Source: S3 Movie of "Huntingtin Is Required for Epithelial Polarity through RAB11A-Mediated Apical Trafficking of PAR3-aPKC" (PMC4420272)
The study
The authors ask what huntingtin (HTT), the protein mutated in Huntington disease, does in epithelial cells. They use mouse mammary gland, human MCF-10A cells and dog kidney MDCK cells grown in Matrigel, where MDCK cells form cysts.

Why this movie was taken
It is one of a set following membrane traffic in living cysts; a control cyst is filmed in a separate movie. Here MDCK cells stably express shHTT2, a short hairpin RNA against dog HTT, and were grown for 4 days in 3-D. The single grey channel is FM4-64, a lipophilic dye that labels membranes and endocytic vesicles, added at 4 µM for 30 min before imaging. Each frame is a maximum intensity projection of a spinning-disk stack of 50 planes (0.6 µm apart in the caption, 1 µm in the methods). Stacks are stated as every 5 min for 2 h, but this file has only 4 frames, so the time between frames is uncertain. One panel; no clock or scale bar visible.

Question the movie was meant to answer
Where does the dye go over time in a cyst whose cells have reduced HTT, and how does this compare with control cysts?

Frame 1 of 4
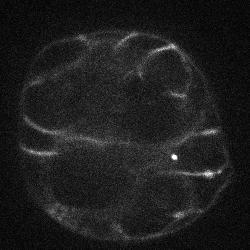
An MDCK cyst is a ball of epithelial cells whose basal faces meet Matrigel, whose lateral faces adhere to neighbours, and whose apical faces normally enclose a central lumen sealed by tight junctions. FM4-64 arriving from outside should insert first into basal and accessible lateral membrane. Cells then internalise it by endocytosis, and vesicles can recycle it or carry it across the cell toward the apical side. In other work, HTT serves as a platform for dynein and kinesin on vesicles, and lowering it slows axonal transport [PMC3610688], so the movie probes how this traffic runs when shHTT2 lowers HTT.

After the loading period, the dye is mainly at the cell surface. Lateral contacts are labelled most strongly, often near their basal ends and fading inward, while the basal outline is thin and dim. Two apposed membranes probably account for part of that difference. Cell interiors are mostly dark, except for one intense spot between two lateral borders, toward the cyst's interior; a second bright swelling sits on the lower of those two contacts, near its basal end. The spot may be an endosome or vesicle cluster, but a dye aggregate is possible. No labelled apical membrane clearly outlines a central lumen; the large dark regions could be cytoplasm or lumen, and projection blurs depth. The paper's control cyst also starts with strong lateral contacts, a thin basal outline and almost no apical label, so this starting pattern alone is not a sign of HTT loss.

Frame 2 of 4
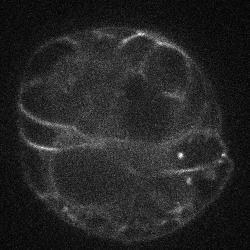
The cells appear to be taking dye inward, but without delivering it to any one recognisable apical site. Their interiors carry about half as much haze again as before, strongest where lateral borders meet deep in the cyst. This probably reflects endocytic vesicles too small to resolve, though a change in focus or out-of-focus membrane could add to it. The original bright spot persists between the same two borders, dimmer and only slightly displaced, and a second, weaker spot now lies across the lower border in the neighbouring cell. The swelling on that border is gone, and two small beads sit at the border's basal corner instead; the swelling may have split or shifted, or its membrane left the focal plane. These could all be endosomes, but two frames cannot establish their route.

The cells also shift slightly against one another. One narrow cell's lateral membranes are now traceable further inward, where they converge, and the bright contact in the upper part of the cyst now lies closer to the periphery. Cell movement or a small focus change could explain this. Lateral membranes still hold strong label, undiminished overall, and no continuous labelled lumen boundary has emerged. In the second frame of the control movie, dye already outlines part of a central lumen. The difference fits poor apical delivery after HTT loss, if the two movies share a time base.

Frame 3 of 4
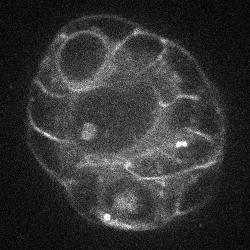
The cells now hold more dye inside, and it gathers most in the cytoplasm between their lateral contacts and a large dark central space. This fits continued endocytosis, with vesicles moving inward from the surface. The lateral contacts have brightened too, so dye is being added overall rather than simply drained from them. The darker ovals nearer the basal side are probably nuclei, which exclude the dye. The central space is probably a lumen, but hazy cytoplasm rather than a sharp, bright apical membrane marks its edge: that edge is only about a fifth brighter than the cytoplasm just behind it, whereas a control cyst's lumen rim by its third frame is about twice as bright. Dye may therefore reach the subapical region without concentrating at the apical surface, as expected if HTT loss impairs the last step of delivery.

A compact labelled body lies inside the central space near its edge, and a broader, hazier one sits in a dark ring low in the cyst; shed cells, membrane debris or an infolded cell could produce them. The double bright spot near the earlier punctum could be clustered endosomes, and another intense spot sits at the basal edge of a lower cell. A large, rimmed round compartment also appears in the upper part: a second lumen, a vacuole or a rounded cell could explain it. Most contacts can no longer be matched to the previous frame, so rearrangement, rotation or a focus shift may have revealed some of these structures.

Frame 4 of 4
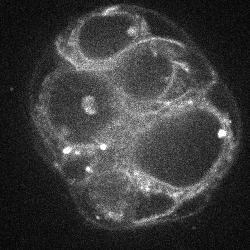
The cells' cytoplasm now holds dye about as brightly as many of their lateral contacts, fitting continued endocytosis. Contacts are still well labelled, so they have been matched rather than emptied. Dye forms a broad haze between and around the dark compartments, with several bright puncta: a group in neighbouring cells close to the basal surface, and one at the basal-side rim of the largest compartment. These are probably endosomes, scattered among cells rather than gathered at one shared apical pole, though I cannot trace them back to the earlier spots.

Several round dark compartments, about a fifth to a third of the cyst's diameter, now share its interior, and two enclose a labelled body. Two may continue from the previous frame: the upper rimmed one, and the space with a compact body, which now lies nearer one side. My call of one central lumen therefore looks too confident. The larger ones are probably separate lumens or vacuoles, since darker zones, probably nuclei and basal cytoplasm, still lie between them and the thin basal outline; some smaller ones may be nuclei. Diffuse cytoplasm borders most of them, without a consistently bright apical membrane. Cell rearrangement, rotation or a changed focal depth could each contribute to so large a change.

Overall, dye enters these shHTT2 cells without clear apical concentration. The control cyst ends with a sharp apical rim around one lumen, and an shHTT2 cyst given back full-length HTT does too, which supports HTT loss as the cause of the missing apical delivery.

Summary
MDCK cells face Matrigel basally, adhere laterally and normally turn their apical membranes toward a shared lumen. FM4-64 enters exposed membrane, is internalised by endocytosis and can then be recycled or carried across the cell. In other work, HTT serves as a platform for dynein and kinesin on vesicles [PMC3610688]; shHTT2 lowers it here. In frame 1, dye sits mainly at lateral contacts, with a thin basal outline, dark interiors and one intense spot. By frame 2, interior haze rises by about half, and further weak spots appear. By frame 3, dye fills much of the cytoplasm around a large dark space, and intense puncta lie both inside and at a basal edge. In frame 4, the cytoplasm is brighter still, puncta are scattered, and several round compartments share a cyst whose basal outline stays nearly round. Signal inside the cyst rises about 2.5-fold overall, and continued uptake probably explains this. The stated 5 min interval would put these frames at 0, 5, 10 and 15 min, but four frames across 2 h would be far sparser, so only their order is secure.

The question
Dye starts at lateral membranes (frames 1 and 2) and builds up as diffuse cytoplasmic label and scattered puncta (frames 3 and 4), while the contacts stay labelled. It never forms a consistently bright apical rim or gathers at one shared pole. Compared with the control movies, the start is alike but the end is not. The control cyst begins with lateral label, partly outlines its lumen by its second frame, and ends with a continuous apical rim around one lumen, about twice as bright as the cytoplasm behind it. Two further controls also gain a single outlined lumen, more hazily in one. Here the edges of the dark spaces are mostly only 1.2 to 1.5 times as bright. A cyst with a second hairpin, shHTT1, repeats the cytoplasmic haze and multiple compartments, and full-length HTT given to shHTT2 cells restores a rim around one lumen. So HTT loss probably impairs delivery to the apical membrane rather than uptake, since the control's signal rises by a similar factor. Each movie is one cyst, and display settings may differ. Frames 2, 3 and 4 cannot be matched structure by structure, and they resemble thin sections more than deep projections, so depth or rotation could account for part of the change within this movie. Vesicle routes cannot be traced.

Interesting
First, several round dark compartments share the cyst in frame 4, and the shHTT1 cyst has them too, while the three controls and the rescued cyst show one lumen. They could be multiple lumens, implying that cells failed to agree on one apical site, or large vacuoles; some may be nuclei. In other work, knocking down the trafficking gene DENND5A in MDCK cells also gave more abnormal cysts, the reported types including multiple lumens [PMC4303893]. I am moderately sure they are separate compartments, less sure of their identity. Staining for podocalyxin, ZO-1 and DNA, in full stacks, would decide.

Second, labelled bodies lie within dark spaces in frames 3 and 4. They could be shed or dying cells in a lumen, membrane debris, or, if the space is a nucleus, an infolding of its envelope. My confidence is low. Cleaved caspase-3 and DNA stains would help.

Third, the cells keep gaining dye while their lateral contacts do not dim. Dye left in the medium or Matrigel could keep feeding the surface, or recycling could return it there. My confidence is low. Washing the dye out after loading and following the total signal, in control, shHTT2 and HTT-rescued cysts, would separate these.

